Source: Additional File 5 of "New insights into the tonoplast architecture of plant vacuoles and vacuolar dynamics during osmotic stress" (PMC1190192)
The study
The authors use tobacco (Nicotiana tabacum, Wisconsin 38) suspension cells expressing the tonoplast aquaporin fusion BobTIP26-1::GFP, which labels the vacuolar membrane (tonoplast), to study vacuole shape by confocal microscopy in normal medium and under osmotic stress.

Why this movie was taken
To follow living cells through one plasmolysis-deplasmolysis cycle. Cells stuck to a cover slip in a perfusion chamber were bathed in MS culture medium; medium with 0.5 M sorbitol was added at 10 min and normal MS medium was returned at 23.5 min. Imaging was on an inverted laser confocal microscope with a 63x water-immersion objective. The movie opens with a title card; the last frame is a single greyscale view that looks like transmitted light (probably Nomarski contrast); whether GFP is also shown is unsure. Time is printed bottom left, medium changes top left. Total time 52 min; frame interval not stated. Scale bar 20 µm.

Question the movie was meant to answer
What happens to the cell contents and to structures inside the vacuole, if anything, when the outside medium is changed and then changed back?

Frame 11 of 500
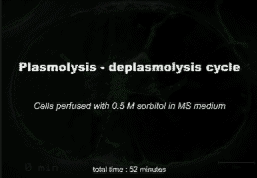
A tobacco suspension cell is mostly vacuole: a thin cortical layer of cytoplasm lies between the plasma membrane and the tonoplast, and cytoplasmic strands sheathed in tonoplast cross the vacuole to link this layer with the nucleus. Vacuolar solutes draw in water until turgor presses the protoplast against the stiff wall. Because the tonoplast is highly water-permeable, helped by aquaporins such as the TIP that carries GFP here, the vacuole should follow outside osmolarity within minutes. Adding 0.5 M sorbitol should pull water out, collapse turgor and peel the protoplast from its wall; returning MS medium should reverse this. Membranes stretch only a few percent, so the open question is where surplus tonoplast goes as the vacuole shrinks, and whether strands and other structures inside it survive.

The living contents are still in MS medium at 0 min and appear turgid, though the title card is only fading into the image. The rounded outline is full, with no obvious gap between contents and wall. Faint lines run from a denser central region to the periphery. Some are probably transvacuolar strands meeting at cytoplasm around a nucleus, but a line spanning the outline could also be a cross wall between sister cells; the view is too dim to decide. Weak signal along these lines and the cortex is probably TIP-GFP on the tonoplast.

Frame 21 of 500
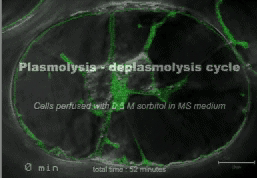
The outline most likely encloses two turgid sister cells sharing a cross wall, still in their starting state at 0 min; the brightening is the title fading out, not a rise in TIP-GFP. The tonoplast signal is now unmistakable, which settles the earlier doubt about GFP. A straight, broad labelled line runs from one side of the outer wall to the other, with a granular, GFP-poor nuclear region on each side, as expected where two vacuoles face each other across a thin wall and two films of cytoplasm. One cell crossed by a thick strand remains possible. Labelled tonoplast also follows the outer wall closely around nearly the whole pair, so turgor is holding the cortical cytoplasm as a thin film between vacuole and wall.

True tonoplast-bounded strands fan out from each nuclear region toward the cortex. In other plant cells actin supports such strands (PMC9967756), and they carry streaming organelles. Strands that seem to end blindly probably leave the optical section. The intense central patch lies beside the cross wall and is probably tonoplast folded, densely packed or seen face-on; it could be a store of surplus membrane, but one plane cannot show that. These strands and this patch are the structures to follow once sorbitol arrives.

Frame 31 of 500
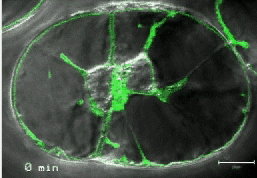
Neither cell has visibly changed: both are still turgid in MS medium at 0 min, and their strands hold the same positions as the title clears. This is probably one image held under the fade, so the stillness says nothing about whether cytoplasm is streaming.

The clear view does support the idea that blind-ending strands continue out of focus. Beyond the tapered, TIP-GFP-labelled strand from the nuclear cytoplasm on the scale-bar side, a fine unlabelled thread runs on to the cortex. Transmitted light samples more depth than the confocal section, so this is probably the same strand passing out of the GFP plane. The two straight stretches that join the central cytoplasm to opposite outer walls differ from these strands: each is broad, with labelled edges and a dimmer core. That fits two tonoplasts, one from each vacuole, with cytoplasm and a cross wall between them, and strengthens the two-cell reading. The strands, anchored at both cortex and nuclear cytoplasm, are the baseline: when a vacuole shrinks, they must shorten, bend, break or be drawn along with it.

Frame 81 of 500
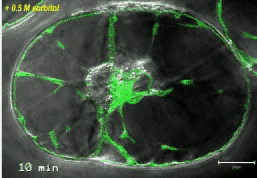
The two turgid cells continually rebuild their transvacuolar strands during ten minutes in MS medium, while their size stays steady: the width enclosed by cortical TIP-GFP varies by less than about 1%. TIP-GFP still hugs the wall and no protoplast gap has opened, so at 10 min the sorbitol, just added, has not yet visibly withdrawn water.

The straight double line between the cells keeps its course, as a wall should, while the strands around it change. In the scale-bar cell, the strand beside its upper end loses its broad labelled link to the nuclear cytoplasm by 4 min. From 2 to 6 min, thick labelled tonoplast lines the lower end of the cross wall and sweeps out along the cortex of first the neighbour and then the scale-bar cell; by 10 min a separate branch runs from there to the scale-bar cell's cortex, and a new labelled strand projects inward from the neighbour's far cortex. Actomyosin probably drives this sliding and branching, though some pieces may simply cross the focal plane, since faint threads continue beyond them.

The tonoplast patch beside the cross wall shrinks by about a quarter by 6 min and expands again by 8 min, so it is not a fixed membrane store. Because the network is this dynamic, later strand changes alone will not prove an osmotic response.

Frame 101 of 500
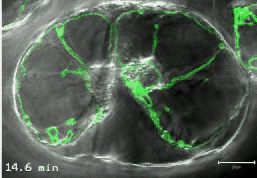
Both cells are now plasmolysing: water leaves the vacuoles, turgor collapses, and the protoplasts pull off their walls while sorbitol medium presumably enters the gap through the porous wall. Turgor falls first. At 13 min TIP-GFP still lies near the wall, but the outline has narrowed by a few percent: the wall at the neighbour's far end has moved in by about 1.5 µm, and the smooth outer wall near the scale bar has buckled, as expected when a wall stretched by turgor recoils. By 14.6 min a deep wedge has opened from the lower wall to the nuclear cytoplasm, and the margin near the scale bar has also detached. The neighbouring cell beyond the outer wall has pulled off too, its TIP-GFP packed into a corner.

The retreating surfaces form two lobes, and the straight upper line resolves into two facing tonoplasts with rounded shoulders. A faint line crosses the wedge to the outer wall, which fits a thin cross wall between two sister protoplasts whose nuclei lie beside it; one deeply folded protoplast is now unlikely.

Transvacuolar strands survive the shrinkage. In the scale-bar cell, a strand seen earlier only as a faint thread is now labelled from the nuclear cytoplasm to the far cortex. Small TIP-GFP rings along the retracted edges may be surplus tonoplast folding inward, or strands in cross-section.

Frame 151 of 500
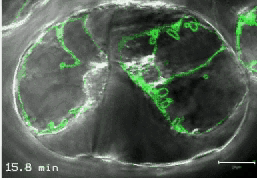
Both protoplasts keep losing water, and surplus tonoplast is now being folded into the vacuoles. The cell on the scale-bar side shrinks first: it peels its upper edge from the wall within about 0.3 min, then retreats more slowly, and by 15.8 min its cross-section is down to roughly 60% of the turgid area. Its neighbour, at roughly 70%, draws back from the shared wall later. This exposes a continuous cross wall, which confirms two separate cells.

TIP-GFP loops multiply and enlarge along the retreating faces, including the newly freed upper edge, while the still-attached flank stays smooth. That match favours invagination over strands seen end-on: a nearly inextensible membrane is probably buckling inward as its enclosed volume falls. One plane cannot tell spheres from tubes or folds, but in the study's z-series through another plasmolysed cell of this line, many such loops are inward folds still joined to the tonoplast.

The long strand in the scale-bar cell survives, but its neighbour's strand loses its visible link to the nuclear cytoplasm and becomes a hook, by breakage or by leaving focus. The nuclear regions stay close to the cross wall, where a fine thread suggests residual adhesion, perhaps at plasmodesmata.

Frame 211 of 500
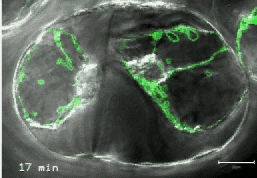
The cell across the cross wall from the scale bar now does most of the shrinking, and its nuclear cytoplasm, which had stayed against the cross wall, detaches from it between about 16 and 17 min. As the vacuole loses volume, the retreating upper shoulder bends in toward the hooked strand, which shortens and thickens instead of disappearing. The nuclear region stays coherent and rounds up, as expected once adhesion no longer stretches it.

The scale-bar cell has slowed: its lower face barely moves, though its upper edge still peels from the wall at the far shoulder. Its long strand persists. Loops on its lower face crowd into a dense TIP-GFP band, while two on the upper edge stay open, so surplus tonoplast is probably being packed at the margin.

Small labelled bodies also appear within the neighbour's vacuole, one faint at 16.6 min and then stronger. They could be vesicles or tubes and strands entering the plane; no pinching-off is visible. The fine thread to the cross wall is still faintly visible, resembling the Hechtian strands of other plasmolysed cells.

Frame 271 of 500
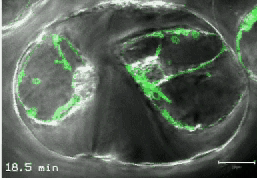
Shrinkage has nearly stopped in the scale-bar cell, which is mostly rearranging surplus tonoplast, but it only slows in the neighbour. The scale-bar cell's lower face hardly moves. The neighbour loses roughly another 15% of its cross-section: its upper shoulder sinks, its nuclear face moves farther from the cross wall and its outer flank starts to leave the wall.

In the scale-bar cell, the crowded TIP-GFP loops beside the nuclear cytoplasm extend into the vacuole as paired, finger-like profiles from about 17.4 min, narrowing to a spike by 18.5 min. This favours tubular or sheet-like folds over spheres there. On the neighbour's lower flank, a loop likewise lengthens into a double-edged profile.

One upper-edge loop enlarges until 17.8 min, then abruptly becomes a small ring apart from the margin. Nearby bodies fade at about the same time, so a tube leaving focus is as likely as pinching-off. The neighbour's isolated ring persists and drifts slightly, resembling a vesicle or a tube in cross-section. The scale-bar cell's long strand survives, its kinks easing into a smooth bow.

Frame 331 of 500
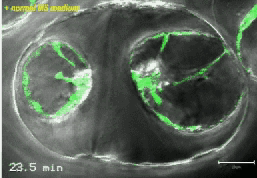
The neighbour goes on losing water while both protoplasts pass from angular to rounded, convex plasmolysis, as wall contacts let go and cortical tension probably minimises their surface. The neighbour peels its outer flank from the wall, loses about another fifth of its cross-section after 18.5 min, and is nearly round by 23.5 min at a little under 40% of its turgid area. The scale-bar cell stays close to half its turgid area: it loses its pointed upper shoulder, mostly by 21 min, and its flat lower face bows outward, though it stays attached at the far wall. Normal MS has only just been returned, so no re-swelling is visible yet.

Surplus tonoplast gathers beside the nuclei: TIP-GFP thickens there, masks the GFP-poor nuclear area, and the finger-like fold becomes a stout club. In the neighbour, the hooked strand's side branch separates, and a club-shaped projection now joins the nuclear cytoplasm. Protoplast rotation through the focal plane could contribute to both changes.

The upper-edge loops are gone by 19 min and the neighbour's isolated ring by 19.5 min, so neither can be called a lasting vesicle. The long strand thins and loses its labelled nuclear end, by breaking or leaving focus.

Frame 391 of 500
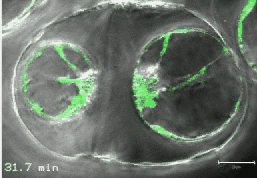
Both protoplasts are beginning to re-swell, first barely and then clearly: the returned MS medium makes the outside more dilute than the vacuolar sap, so water enters the vacuoles. Up to 28 min the main change is that the scale-bar cell slowly loses its remaining corners. Its lower face advances toward the wall by 30.5 min and faster by 31.7 min, when the neighbour's flattened, nucleus-side face also bulges toward the cross wall. The lag probably reflects perfusion and sorbitol diffusing out from behind the wall.

The tonoplast is smoothing as volume returns. The patchy TIP-GFP along the scale-bar cell's lower margin thins to a line with one thick patch, suggesting that folded membrane is being reused. Beside its nucleus, the club merges into a broad, granular mass, by unfolding or a shift in focus.

Strands persist in both cells. The long strand's labelled end again nearly meets the nuclear cytoplasm, favouring loss of focus over the breakage I considered earlier.

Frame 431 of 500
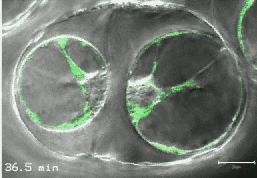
Both protoplasts keep swelling steadily as water enters their vacuoles. The neighbour gains most, closing on its outer wall and the cross wall. The scale-bar cell expands downward and toward the cross wall, while its upper margin hardly moves.

The surplus tonoplast beside the nuclei is being cleared. In the scale-bar cell the dense TIP-GFP mass shrinks mainly by 34 min and uncovers the GFP-poor, rounded nuclear area. By 36.5 min the remainder tapers into a labelled sheath running into the long strand. The neighbour's nuclear cytoplasm clears likewise, and its patchy margin becomes smoother. This supports folded membrane being drawn back onto the growing surface, although a focus shift could contribute.

The neighbour's club shortens by 33 min and joins the hooked strand by 34 min, making a triangular junction and then one strand from cortex to nucleus. This is probably lateral merging, not regrowth of a broken strand. Beside the long strand, a small ring at 33–34 min fades and a short spur appears there by 36.5 min, so it was probably a branch in cross-section.

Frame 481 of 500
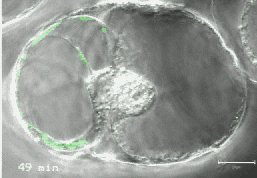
The two cells now diverge: the neighbour keeps swelling with its tonoplast intact, while the scale-bar cell probably lyses late in re-swelling. Until 46.5 min both take up water steadily, from about 60% to just over 80% of their turgid cross-section, and their nuclear faces meet at the cross wall by about 44 min. The buckle in the outer wall near the scale bar stays, so nothing shows that full turgor has returned there. In the scale-bar cell, the folded TIP-GFP mass thins to a sheath and the long strand's labelled part shortens to a stub, consistent with surplus tonoplast returning to the surface; label contrast also falls across the field as the transmitted image brightens, so the thinning may be overstated.

By 49 min that cell has lost its TIP-GFP and strands; its nuclear cytoplasm is a rounded, coarse lump and its margin is granular. The neighbour keeps labelled tonoplast and a thin strand while nearly filling its wall, arguing against bleaching or defocus as the cause of this abrupt loss. Another cell beyond the wall lost its label by 41 min and looks similarly granular.

Rupture itself is not seen. Too little membrane for re-expansion is one guess: plant plasma membranes are known to fail by expansion-induced lysis after freezing (PMC5154533). Acidic sap may also have quenched GFP.

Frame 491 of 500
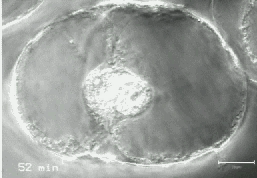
The neighbour now probably loses its tonoplast too: it had re-swelled to nearly fill its wall, then failed between 49 and 52 min. No TIP-GFP appears anywhere in the field, so this view may not include the GFP channel and the missing label says little. The structure in transmitted light says more. The strand and smooth vacuole outline, visible there before, are gone apart from a few specks. Its cortical cytoplasm collapses into granular clumps along the wall, and its nuclear cytoplasm becomes a coarse, rounded lump against the cross wall, much as in the scale-bar cell, which barely changes and shows no repair.

Probably the vacuole burst and its acidic sap disrupted the cytoplasm, though the rupture falls between images. Membrane lost during shrinkage could have left too little tonoplast for re-expansion, but accumulated light damage is also possible. Vacuole size recovered mostly, and much of the folded tonoplast was taken up, during re-swelling. The outer wall near the scale bar is still buckled, and neither cell survived the full cycle intact.

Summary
Two sister tobacco cells share a cross wall, and each has a large vacuole crossed by cytoplasmic strands sheathed in TIP-GFP-labelled tonoplast. Water follows the osmotic gradient, whereas membrane stretches little, so changes in vacuole volume force the tonoplast to fold or unfold.

From 0 to 10 min both cells stayed turgid while rearranging their strands. After sorbitol arrived at 10 min, turgor fell first: by 13 min the outer wall had pulled in slightly and buckled while the tonoplast still lay near it. The protoplasts had peeled away by 14.6 min. From about 15 to 18.5 min TIP-GFP loops and finger-like folds formed along retreating margins. By 23.5 min both protoplasts were rounded, the neighbour at a little under 40% and the scale-bar cell at about half of its turgid cross-section, and labelled membrane had gathered beside the nuclei.

After MS medium returned at 23.5 min, re-swelling was slight until 28 min and clear by 31.7 min. The folds diminished, the nuclear faces met at the cross wall by about 44 min, and both cells passed four-fifths of their turgid section by 46.5 min. The scale-bar cell lost its tonoplast label and strands by 49 min. By 52 min both cells looked granular and were probably dead.

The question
When water leaves, the cell contents detach from the wall and round up. The surplus tonoplast appears as loops, fingers and dense patches, while some transvacuolar strands persist or bend (frames 101–331). When water returns, the vacuoles re-expand, folded membrane diminishes, and strands merge or remain until late (frames 391–481).

The movie answers clearly for shape and size, but only partly for internal structures: one optical plane cannot separate vesicles from tubes or folds, or breakage from loss of focus. The study's z-series through another plasmolysed cell shows many similar loops as inward folds still joined to the tonoplast, which favours folding here. The movie does not show full recovery. Frames 481–491 suggest lysis; frame 491 may be transmitted light only, so its missing GFP is weak evidence, and missing strands and granular cytoplasm matter more.

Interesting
1. Folded tonoplast accumulates mainly beside the nuclei (frames 211–391). Perinuclear cytoplasm may gather or hold surplus membrane. I am moderately sure of the pattern, less of the cause, since protoplasts may rotate. Fast z-stacks with an actin marker, with and without latrunculin, would test this.

2. The sister cells respond unequally: the scale-bar cell shrinks first but stops near half its turgid section and stays attached at its far wall, whereas the neighbour starts later and shrinks on to a smaller, rounder protoplast (frames 151–391). They may differ in sap osmolarity or wall adhesion. The difference is clear in this plane; its cause is a guess. Measuring three-dimensional volumes across graded sorbitol, with a plasma membrane marker, would separate these.

3. Cells fail at different times, late in re-swelling: one beyond the wall by 41 min, the scale-bar cell by 49 min, the neighbour probably by 52 min. Insufficient membrane or light damage could explain this; a wall still buckled beside the scale-bar cell suggests that over-inflation against the wall is not needed. I am fairly sure of the first two label losses, less of rupture. Illuminated controls without sorbitol, slower dilution, and viability and vacuolar pH dyes would test it.

